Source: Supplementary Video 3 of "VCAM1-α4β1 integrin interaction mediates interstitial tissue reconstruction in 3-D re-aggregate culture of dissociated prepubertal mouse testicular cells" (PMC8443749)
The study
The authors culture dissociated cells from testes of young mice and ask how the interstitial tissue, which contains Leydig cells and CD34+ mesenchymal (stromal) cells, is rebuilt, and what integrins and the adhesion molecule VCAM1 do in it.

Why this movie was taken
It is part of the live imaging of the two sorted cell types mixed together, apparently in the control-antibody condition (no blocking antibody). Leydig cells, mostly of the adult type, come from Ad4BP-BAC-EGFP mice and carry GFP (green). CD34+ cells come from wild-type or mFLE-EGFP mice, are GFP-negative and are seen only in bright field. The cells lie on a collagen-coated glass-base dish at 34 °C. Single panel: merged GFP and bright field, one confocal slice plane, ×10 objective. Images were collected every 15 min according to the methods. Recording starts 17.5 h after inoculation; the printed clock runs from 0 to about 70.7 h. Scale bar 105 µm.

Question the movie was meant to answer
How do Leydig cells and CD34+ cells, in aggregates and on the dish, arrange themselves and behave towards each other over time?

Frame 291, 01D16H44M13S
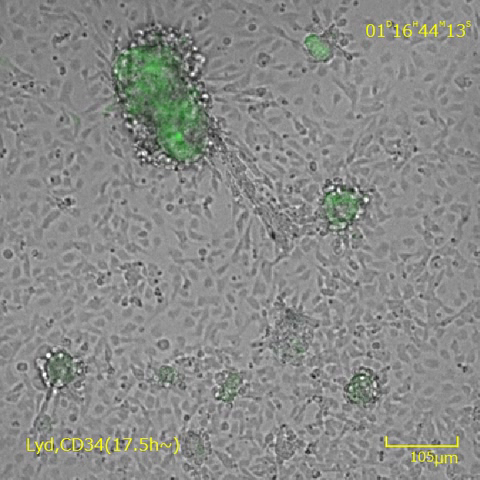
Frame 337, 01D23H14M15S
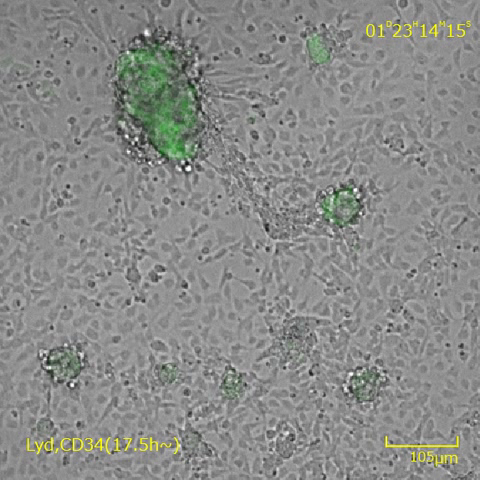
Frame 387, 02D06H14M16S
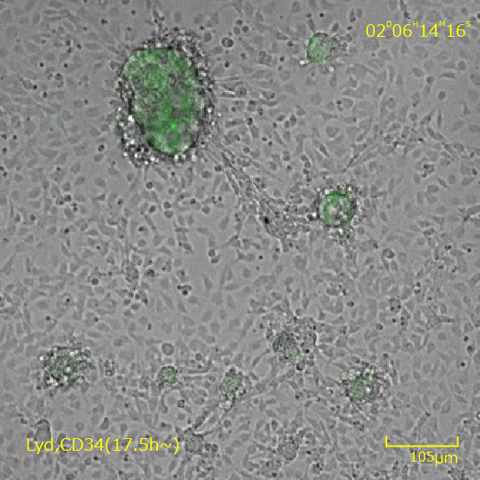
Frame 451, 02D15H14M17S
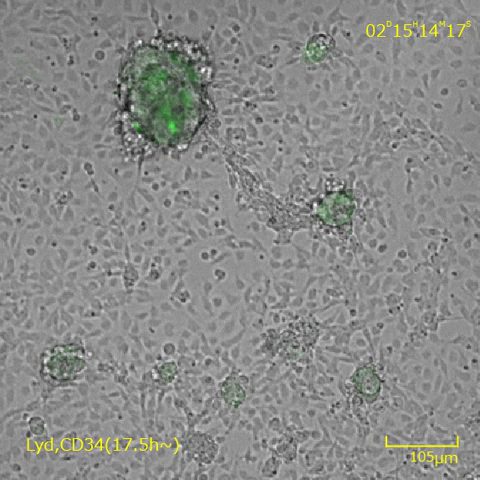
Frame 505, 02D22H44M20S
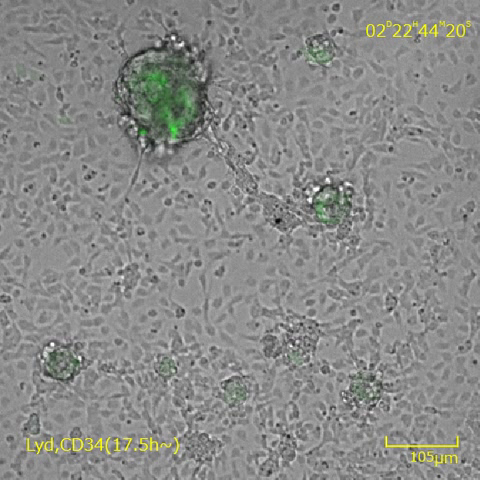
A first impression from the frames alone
A smooth sheath and pale border appear to replace the round-cell rim, starting on the stromal side. Frames: a smooth dark contour without a thick round-cell layer is visible on the cord-facing flank by roughly 42 h (around frame 303). By the end it surrounds most of the body, with a pale GFP-poor border inside it and flattened cells outside. The background tells us only that CD34+ cells belong to the tissue being rebuilt; in the testis, CD34+ stroma borders Leydig clusters. Inference: spindle cells that arrived end-on may have turned tangential and encapsulated the cluster, giving a two-step route of approach followed by wrapping. Alternatives are flattened dim Leydig cells, bleaching, or a slice that moved relative to a rounder, taller body.

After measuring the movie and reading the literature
Late smoother clump edge, sheath not shown
In one clump of mouse testis cells, the coat of round cells thins modestly at the end of the film and looks flat in places, but tests did not show that a sheath forms or starts on the stromal side, and the pale edge may only reflect fading or the height of the view.

When Leydig cells and CD34+ stromal cells are mixed, green Leydig cells gather inside and GFP-negative round cells coat them. The first reader proposed that late in this movie the coat of the large fused body gives way to a smooth sheath with a pale border, starting on the side facing the stromal cord.

The tests that such a sheath needs did not come out for it. If coat cells wrapped the body, rim texture should turn tangential. A first index rose, but once pixels near the two edges of the rim were excluded it went only from -0.03 to 0.05, no higher than in the same body early on, when it had a full round-cell rim, or in two small clusters. The dark contour could not be told from a broken-up null in a way that tracks time; it is already visible at frame 303 on both flanks, beneath the round cells. The rim is thinnest throughout on the north-west, away from the cord, and thins most in the south. No spindle cell was followed from end-on to tangential.

What is seen is smaller. The outline rounds and shortens by 12%, and round-cell spots per length of rim fall by 5-23%, depending on threshold, mainly in the last quarter. In that period the body loses fine detail while the dish stays sharp, so part of the fall may be focus. Round cells persist on the north-east and south-west. Two of five sectors, cord side and north-west, end with clearly tangential texture, and by eye the north-west carries thin parallel strands at frames 485-507. Some local flattening is therefore possible in this one body.

GFP near the contour dims relative to the core late on. But green area falls by 41% here and 43% in a separate small cluster, and only a 20 µm stack was recorded, shown as one slice. Slice height, a display threshold or dim outer Leydig cells could each make the pale border; none was tested.

The likeliest account is rounding of an already layered aggregate with modest thinning of its coat. The paper states the layering, and Fig. 4 C4 shows the smoother late body without remark; Supplementary Fig. S3 shows bulging coat cells. The nearest other result is the outer PTMC and p75+ contour in neonatal re-aggregates. The other four movies end at 24 h and cannot test the late change. Full-depth stacks with CD34, HSD3B and smooth-muscle actin staining would decide it.

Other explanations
1. Spindle cells that arrived end-on turn and wrap the body (first reader): about 8%. For: cord-side tangential texture 0.25 at the end. Against: the cord remains a tether, no cell was followed turning (0 cells tracked), rim thinnest on the opposite flank.
2. Resident coat cells flatten in place, patch by patch: about 20%. For: strands by eye, 2 of 5 sectors; a flat outer contour of PTMCs and p75+ cells is known in neonatal re-aggregates. Against: whole-rim texture clear of edges ends at 0.05, no higher than the same body early or the small clusters.
3. Pale border from slice height, display cut-off or fading: about 60% for the border. For: equal GFP area loss in the small cluster, thin stack. Against simple uniform fading: core mean 25.1 at frames 387 and 499 while the margin dims.
4. Dim or dying outer Leydig cells: about 20% for the border. The border lies inside the contour where GFP was present; the paper reads GFP loss in Leydig-only aggregates as dying.
5. Whole-field focus shift or splice: under 5%; dish sharpness steady after frame 303.

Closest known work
Nearest: PMC8443749 (source, opened): same field, two-layer aggregate with round CD34+ cells outside; late smoothing not described. PMC9455925 (opened, passages): review by the same author; same layers, and in-vivo enclosure of mature Leydig cells by thin CD34+ extensions; no late live flattening found. PMC5708723 (opened, passages): neonatal re-aggregates with CD34+ inside, p75+ middle, PTMCs as outer contour, and live round-to-elongated shape change; differs in mixed cells and no Leydig core. PMC6170475 (opened, passages): spindle CD34+ cells around Leydig cells in fixed human testis. PMC10869726 (opened, passages): fibroblasts enwrap a tumour spheroid live, only under compression. Left as new: at most a possible patchy round-to-flat change of the coat on one Leydig aggregate, unproven here.

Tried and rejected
Whole-band tangential index as proof of wrapping: mostly lost when pixels near either edge are excluded, and no higher than early or small-cluster controls. Raw spot count as proof of rim loss: shrinks from -33% to -23% per length, and to -5 to -15% at lower thresholds. Dark-contour path: does not beat its null in any way that tracks time. Bright-pixel fraction in the rim: 0.00-0.06, too sparse. Sector GFP ratios: scatter 0.12-1.37, not used. Added blur of 0.6-0.8 px applied to all frames left the falls similar (-25 to -29% at >25), but it was not matched to the late defocus, so defocus is not excluded. Other movies as late controls: all end at 24 h. Searches without a direct match: checks.

